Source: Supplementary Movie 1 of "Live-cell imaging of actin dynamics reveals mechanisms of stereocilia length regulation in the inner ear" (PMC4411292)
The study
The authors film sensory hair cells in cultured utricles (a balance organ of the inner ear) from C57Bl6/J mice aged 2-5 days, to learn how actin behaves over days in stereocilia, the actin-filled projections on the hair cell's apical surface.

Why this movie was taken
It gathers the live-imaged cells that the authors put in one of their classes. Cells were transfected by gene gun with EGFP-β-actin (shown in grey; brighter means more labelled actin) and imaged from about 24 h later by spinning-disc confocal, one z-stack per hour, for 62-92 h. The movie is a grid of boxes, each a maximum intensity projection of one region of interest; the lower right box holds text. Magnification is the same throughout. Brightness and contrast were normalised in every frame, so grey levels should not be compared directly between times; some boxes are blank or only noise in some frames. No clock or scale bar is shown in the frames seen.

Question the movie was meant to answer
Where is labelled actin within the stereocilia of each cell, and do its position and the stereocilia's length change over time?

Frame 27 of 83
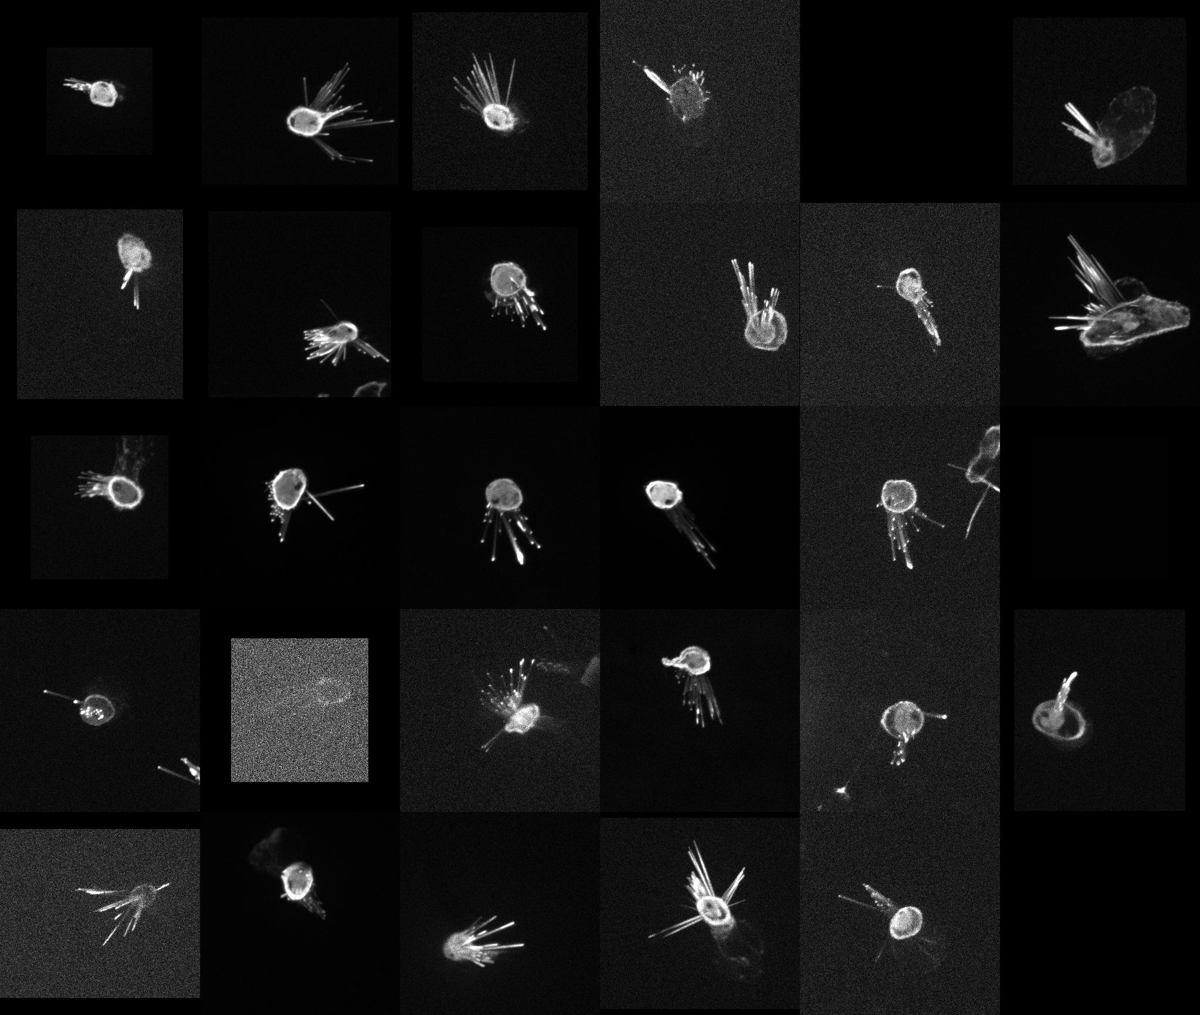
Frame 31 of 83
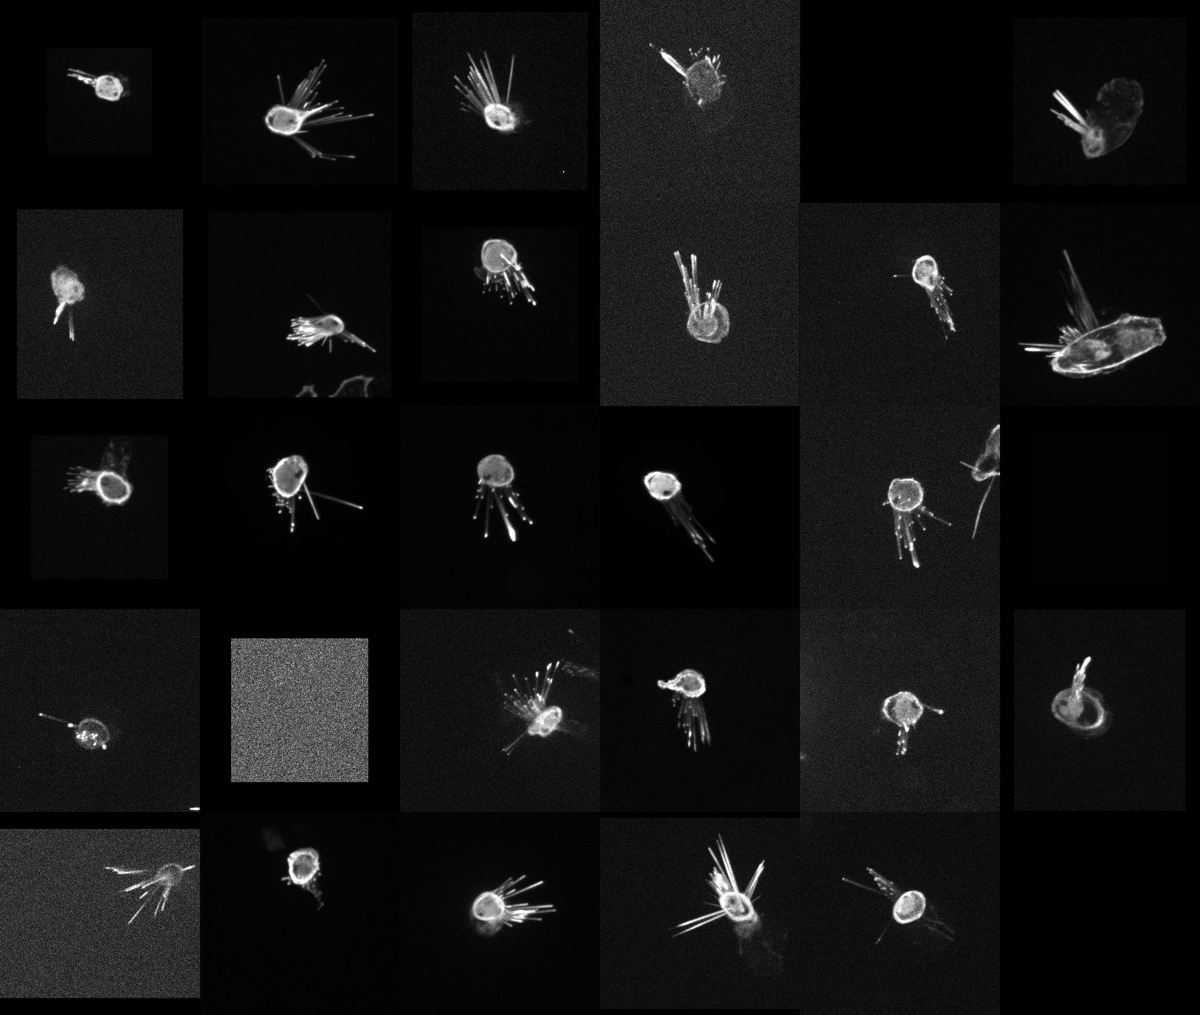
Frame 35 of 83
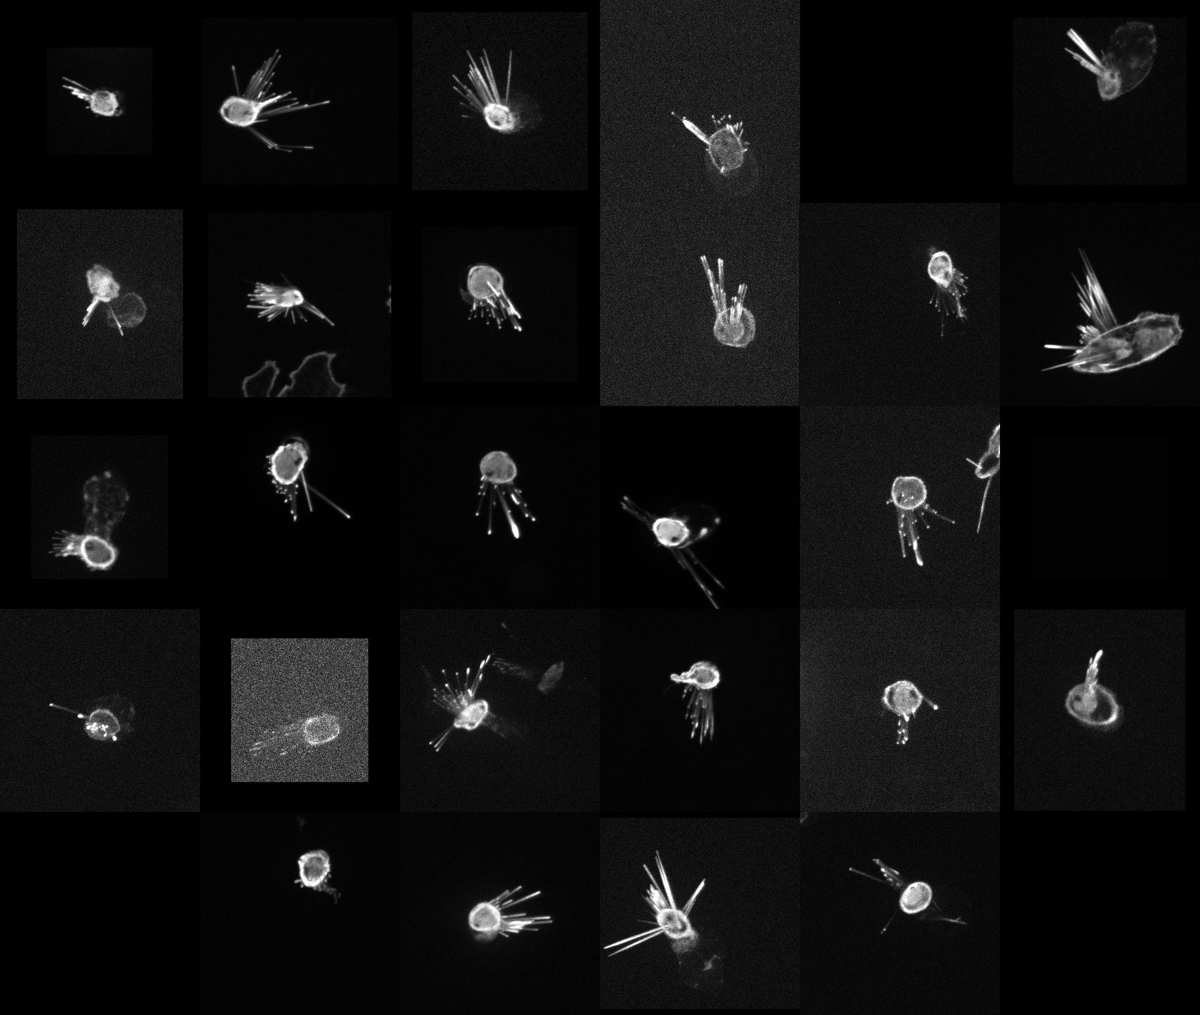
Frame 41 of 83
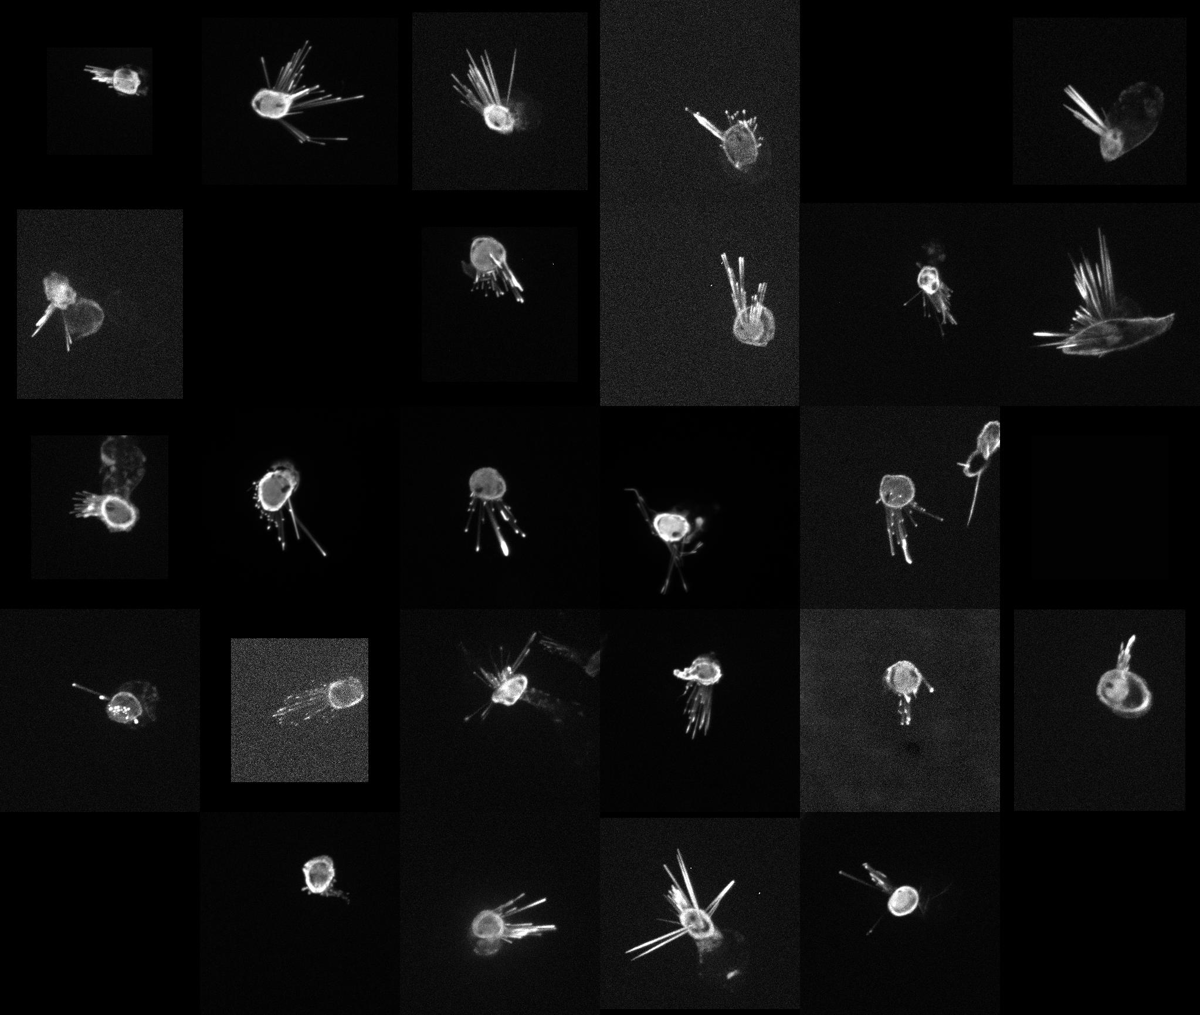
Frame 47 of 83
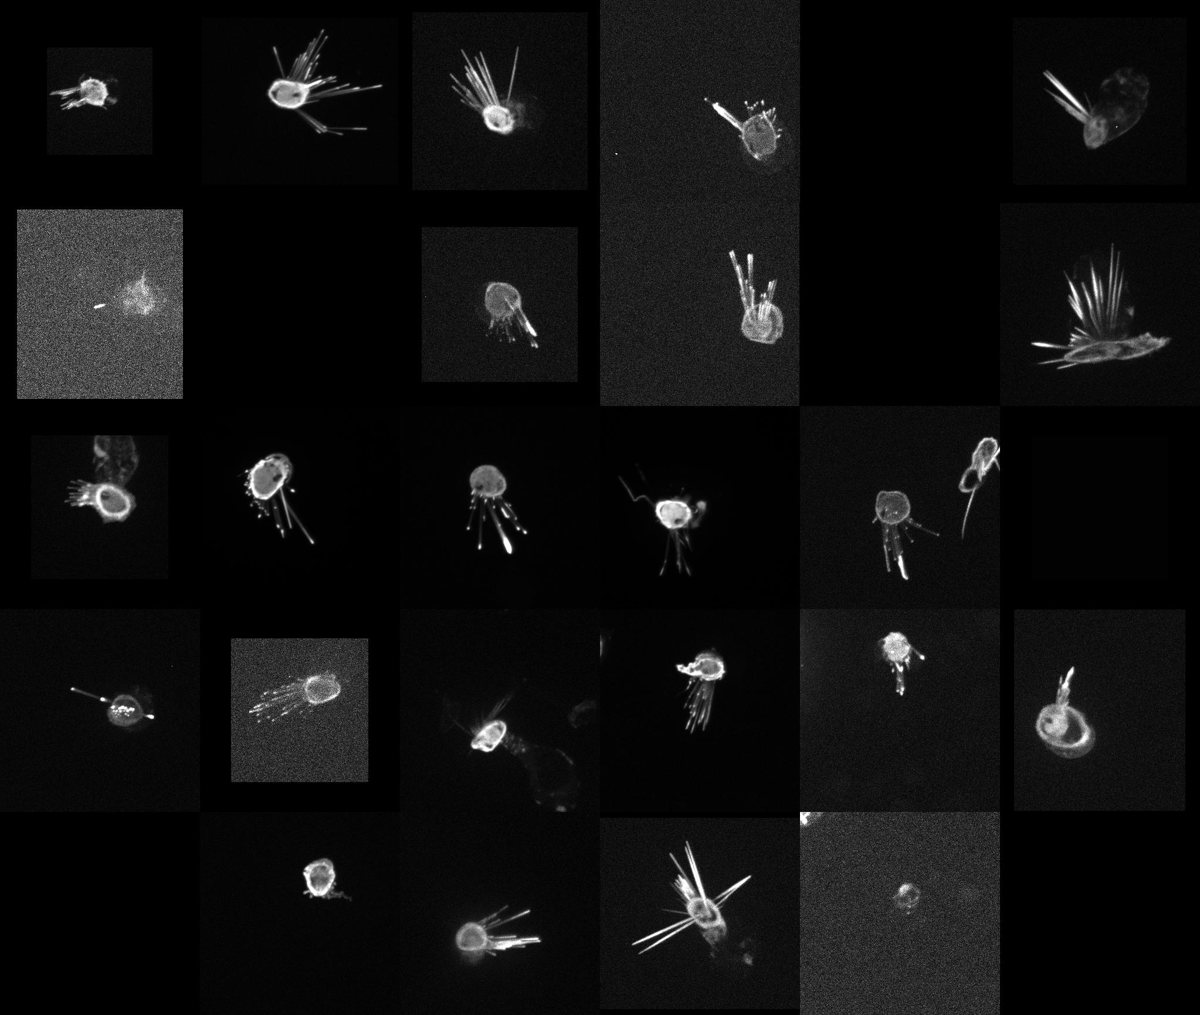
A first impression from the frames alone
Labelled zone grows tipward from a basal edge that stays put for about 30 h. Seen: a strong labelled segment starts beside the tallest stereocilium around frame 27, lengthens distally until about frame 41, then stays as a sharp solid block while its basal edge hardly moves. Inference: that edge acts as a natural fiducial mark in the core. A treadmilling core would carry it toward the base, so its stability argues against treadmilling more directly than tip spots do. The abruptness of the edge also suggests a switch-like start of growth. Overlap of two stereocilia remains possible.

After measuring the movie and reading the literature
Bright actin segment fills, its lower edge fixed
In one filmed hair cell, a bright stretch of newly labelled actin fills the gap between a shorter bristle's tip and its taller neighbour's tip and its lower edge then stays within a few pixels for 31 hours, which fits the paper's own conclusion that the actin core does not flow downward; the authors show this very cell in their Figure 1.

Stereocilia are actin rods arranged as a staircase. If their cores treadmilled, a boundary between strongly and weakly labelled actin should travel toward the cell. The first reader proposed that a sharp boundary in one bundle does not, and used it as a natural mark against treadmilling. Two tests that this needs could not be run: three-dimensional tracing with a membrane marker, and bleaching or photoconversion beside the edge. So what the edge is made of remains untested.

In this one cell the edge is real and nearly still. After registration, its half-maximum lies at 33.8 px from the cell margin at frame 29 and 35.2 px at frame 59; low thresholds creep up to 3.5 px the other way as the block brightens, and other tip spots wander up to 2.5 px. Turnover in 24-48 h predicts tens of pixels baseward. Motion can be seen: the old tip cap's lower edge moves by 5.5 px and back.

The account of its origin needs correcting. Tip spots of two shorter neighbours lie there beforehand; the 7 px between them fills in one or two hours at frames 28-29, and a strand narrower than the tall shaft then reaches the tallest tip by about frame 41, while the gap also fills from the tip side. The best reading, inferred, is that a shorter stereocilium elongates beside the tallest, so the edge is its old tip. Against simple tip growth, the first step is abrupt, and after both ends stop the block more than doubles in brightness (1.15 to 2.70, frames 41-57) while the shaft just below stays flat. Addition around a stable core, published for cochlear stereocilia (PMC12215623), may contribute.

Of four cells viewed enlarged, picked by eye from about 28, two show such a block with fixed ends. In the second, the tallest stereocilium's bright zone appears to shift tipward instead. No comparable case was seen in four other movies, three viewed only coarsely.

The paper already owns the main point. This cell, rotated 180 degrees, is the lower row of Fig. 1a, in the figure on asynchronous elongation. Fig. 5c tests the same logic with photoconverted actin and finds a fixed lower boundary during growth. The authors caution that such elongation may reflect damage or overexpression.

What is left as new is small: a 31-hour edge measurement and in-place brightening in one cell. A rule that catch-up growth stops at a taller neighbour's tip is only a lead.

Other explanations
1. Actin added around the tall stereocilium's own stable core (widening) above its shorter neighbour (0.22). For: in-place brightening; filling from both sides; final block in line with the tall shaft; peripheral EGFP-actin addition is published (PMC12215623). Against: advancing strand narrower than the shaft; the passages read there describe no sharp mid-shaft edge. Width could not be tested because of clipping.

2. A neighbour slides or tilts behind the tallest one (0.13 for the whole event; more plausible for the 1-2 h step at f27-29). For: the two neighbours' spots become aligned just before filling; the authors note stereocilia moving close together in Fig. 2. Against: other spots stay within about 2.5 px; a maximum projection does not sum along z, so stacked dim shafts cannot give 2.7 times body signal.

3. Display normalisation, bleaching or drift (0.03). Against: ratio to body with the adjacent shaft flat at about 0.56; no repeated frames in the cell's visible period.

4. Treadmilling core (0.02). Against: no substantial baseward motion. The authors do report rare stereocilia in this movie with treadmill-like activity; I did not identify which.

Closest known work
PMC4411292 (source, opened): nearest. Same cell, process and conclusion; left as new is only the edge measurement and the in-place brightening in this one cell.
PMC12215623 (opened at passages): new EGFP-actin appears at tips, then around a stable core along the shaft, in cochlear inner hair cells. Same: stable core, shaft addition after tip addition. Differs: no sharply bounded distal block in the passages read.
PMC10101650 (not opened; abstract opening seen): discrete lengthening and widening stages.
PMC4523390 (Narayanan 2015, very slow actin dynamics): title only; could not be opened.

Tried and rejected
Phase correlation failed on this library version; direct cross-correlation used. Shaft width as a test of thickening: rejected, clipping inflates FWHM late on. A single front speed: rejected, depends on threshold and position. My earlier wording 'never baseward' and 'spots within 1-2 px' was too strong: low-threshold edges creep up to 3.5 px baseward and spots wander up to 2.5 px. A second shaft of the target cell (left) also brightens beyond a neighbour's spot, but its edges were not measured, so it is not counted. Absolute scale not fixed. No full census of the movie's cells was made.

